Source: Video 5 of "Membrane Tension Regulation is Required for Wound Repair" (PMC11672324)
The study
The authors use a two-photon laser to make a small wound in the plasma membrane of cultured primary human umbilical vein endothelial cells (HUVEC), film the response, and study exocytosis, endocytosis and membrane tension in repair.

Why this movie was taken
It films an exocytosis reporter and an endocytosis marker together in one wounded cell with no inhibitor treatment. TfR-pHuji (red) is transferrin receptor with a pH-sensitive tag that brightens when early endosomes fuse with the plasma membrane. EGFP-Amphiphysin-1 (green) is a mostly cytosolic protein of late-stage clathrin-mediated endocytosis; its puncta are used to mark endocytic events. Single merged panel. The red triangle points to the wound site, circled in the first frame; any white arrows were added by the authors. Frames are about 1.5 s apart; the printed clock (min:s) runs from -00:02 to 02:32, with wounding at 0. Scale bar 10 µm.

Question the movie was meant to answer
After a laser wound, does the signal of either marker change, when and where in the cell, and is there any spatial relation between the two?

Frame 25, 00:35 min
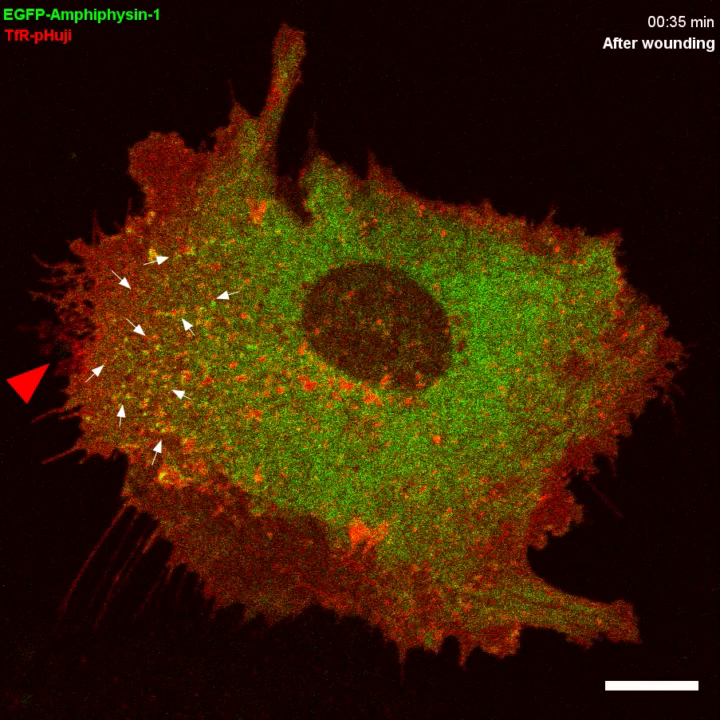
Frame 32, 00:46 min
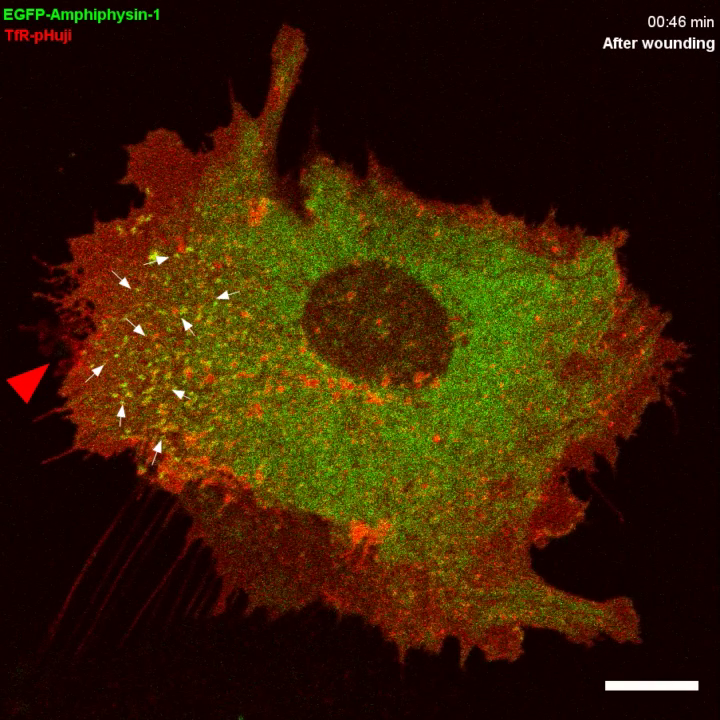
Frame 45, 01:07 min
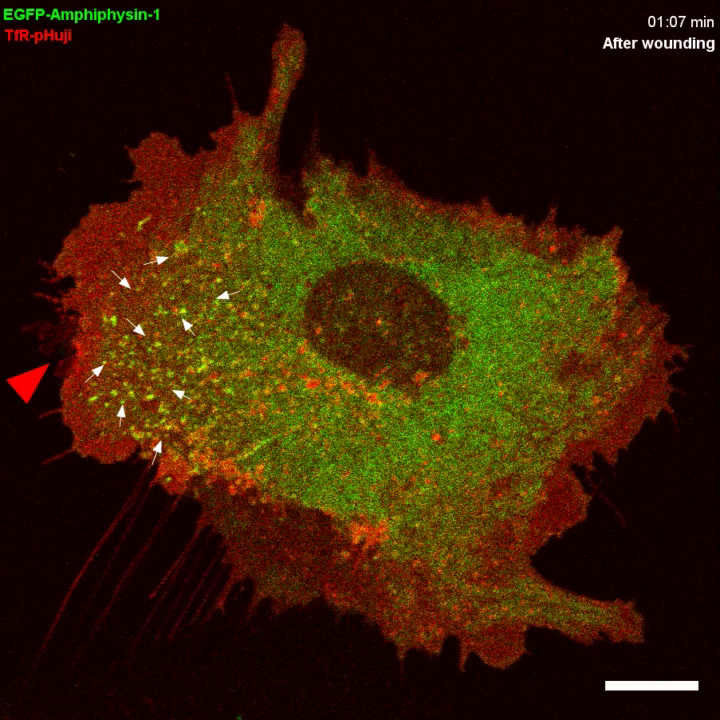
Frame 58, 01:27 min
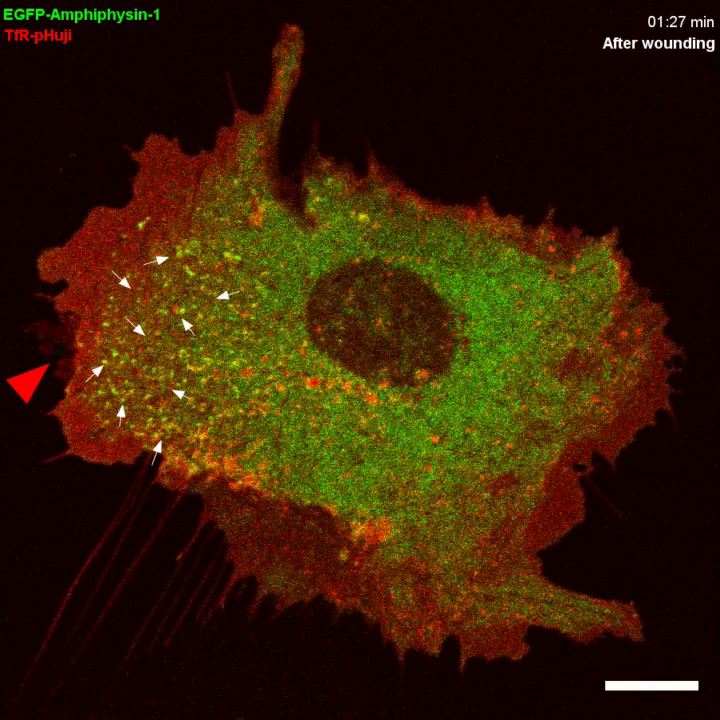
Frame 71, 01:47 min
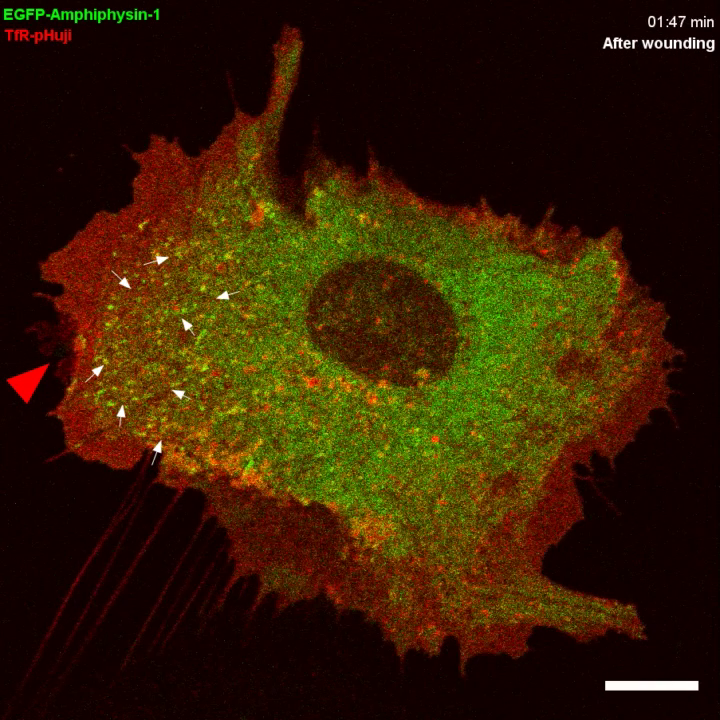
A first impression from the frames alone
Tubules look poor in TfR-pHuji while many puncta look double-positive. Frames: the longer rods (about 0:59, 1:13-1:21, 1:30, 1:42) show mostly amphiphysin, whereas many neighbouring puncta carry both signals. If reproducible, this suggests two kinds of carrier: TfR-containing pits and amphiphysin-coated tubules that exclude TfR, perhaps clathrin-independent. A second reading is that the tubule lumen has already closed and acidified, dimming pHuji. Comparable rod brightness without TfR signal would also argue that bleed-through is not the sole source of double-positive puncta. This rests on a merged, compressed movie.

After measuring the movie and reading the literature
Amphiphysin rods are not clearly receptor-poor
In one wounded cell the long amphiphysin rods look greener than neighbouring dots largely because they lie on greener cytoplasm; after subtracting local background they carry about as much receptor-channel signal as the dots, or slightly less, so the movie does not show a separate receptor-excluding carrier.

What cannot be tested comes first: there are no raw channels or single-label controls, and only one amphiphysin/TfR cell, so how much TfR a rod holds is open. What can be tested is the first reader's contrast, rods poor and puncta rich in TfR, in the same video.

The rods are real and mostly follow wounding. Detections are about 2-5 µm long. The contrast does not hold. In the red plane alone, lines lie under several green rods. With local background removed, 85 rod detections have a red/green ratio of 0.53 and 995 puncta 0.49; 72 matched rods give 0.55 against 0.60. Grouped into 44 tracks, 39 exceed 0.3; the 43 matchable tracks are lower than puncta by 0.10, interval -0.196 to 0. A small deficit is therefore possible, absence is not indicated. The green look has a simple source: uncorrected ratios are 1.01 and 1.13, since rods lie on greener cytoplasm.

Leak is the main worry. The codec couples the channels with slope 0.16-0.29 in the cell and up to 0.49 in dim background, and the red that rises with each rod fits leak. Red also stands at these sites 20 frames before and after, when green is as weak as red, though no shifted-mask control was run there. On one rod, proximal red increases as green falls, but its path begins in a bright TfR patch, and its gap and distal parts do not beat the spatial null. So red beyond leak is likely, not proven. If it were all leak, puncta would be affected equally and the two-carrier idea would still lack support.

Eleven of 85 rod detections, at six sites, are low in red; low ratios are at least as common among puncta, and both classes are low near the wound edge.

In Video 6, with dynamin and TfR-pHuji, rods and puncta also match, 0.53 and 0.53 late after wounding, and one rod before wounding sits on a longer TfR line. That is one cell with another marker.

Acidification, clathrin and openness to the medium are untested. Methods do not exclude FM4-64 with pHuji.

The paper links TfR and amphiphysin puncta but does not discuss rods in what I read; Figure S5A shows this cell by channel. Amphiphysin-family tubules on overexpression and BAR-protein tubules in repair are known. The stated refutation, similar ratios in rods and puncta, is met as far as this video allows; I score the finding low.

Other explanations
1. TfR-excluding, clathrin-independent rods as a class (about 4%). For: the small negative difference; 11 of 85 low-ratio detections. Against: 39 of 44 tracks above 0.3; longest rods no poorer; low ratios are no rarer among puncta. The authors saw no induction of clathrin-independent markers, endophilin-A2 or IRSp53. Needed and not available: clathrin label on rods, raw channels.

2. Closed, acidified lumens (about 4%). Against: over 10 frames after detection red falls only from 25.1 to 18.6 while green halves, 43.7 to 21.7. Needed and not available: alternating pH or acid-insensitive tag. May hold for single rods.

3. Rod red is all leak or EGFP bleed-through (about 12%). For: coupling slopes; rise of red with green at leak slope. Against: standing red before and after; green objects with almost no red (dG 53, dR 3.4). If true, puncta would be equally affected and the contrast between rods and puncta would still not stand.

4. Position effect (contributing). Ratio is 0.30-0.31 for both classes at x 80-150 and mostly 0.46-0.69 further in. 3 of the 6 low-ratio rod sites lie at x below 160, so position explains only part.

5. FM4-64 in the red channel (about 5%). Methods list it in the wounding buffer and do not say it was omitted with pHuji. Unresolved.

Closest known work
Nearest opened: PMC11672324 (source): TfR-amphiphysin association for puncta in this cell; rods not discussed. What is left as new: only that rods share it, with leak unresolved.
PMC7725609 (opened, passages): endophilin-A2 tubular endocytosis in repair of caveolin-1-null fibroblasts. Same: BAR-protein tubules in repair. Differs: cholera toxin B, pore-forming toxin; no TfR comparison in passages read.
PMC3995651 (opened, passages): overexpressed BIN1 N-BAR makes long tubules in over 90% of C2C12 cells. Same: amphiphysin-family tubules on overexpression. Differs: no wound, no TfR in passages read.
PMC10161044 (opened, passages): early endosome exocytosis in wounded HUVEC; EM shows vesicular and tubular endosomes. No amphiphysin hit in the search.
Abstract openings only: PMC10667805, PMC6912536 (GRAF1 tubules with TCR, unlike transferrin).

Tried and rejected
Full-resolution ratios dropped: noise correlation between channels is 0.57. The gap in green on the main rod with red continuing (14.8 against 2.2) looked like proof of TfR without leak, but 21% of shifted paths do as well. Per-detection counts inflate n, hence 44 tracks. Video 3 too dim for rods. Not run: shifted-mask control at lags of 20 frames; rod-by-rod persistence of red beyond the one rod; clathrin on rods.

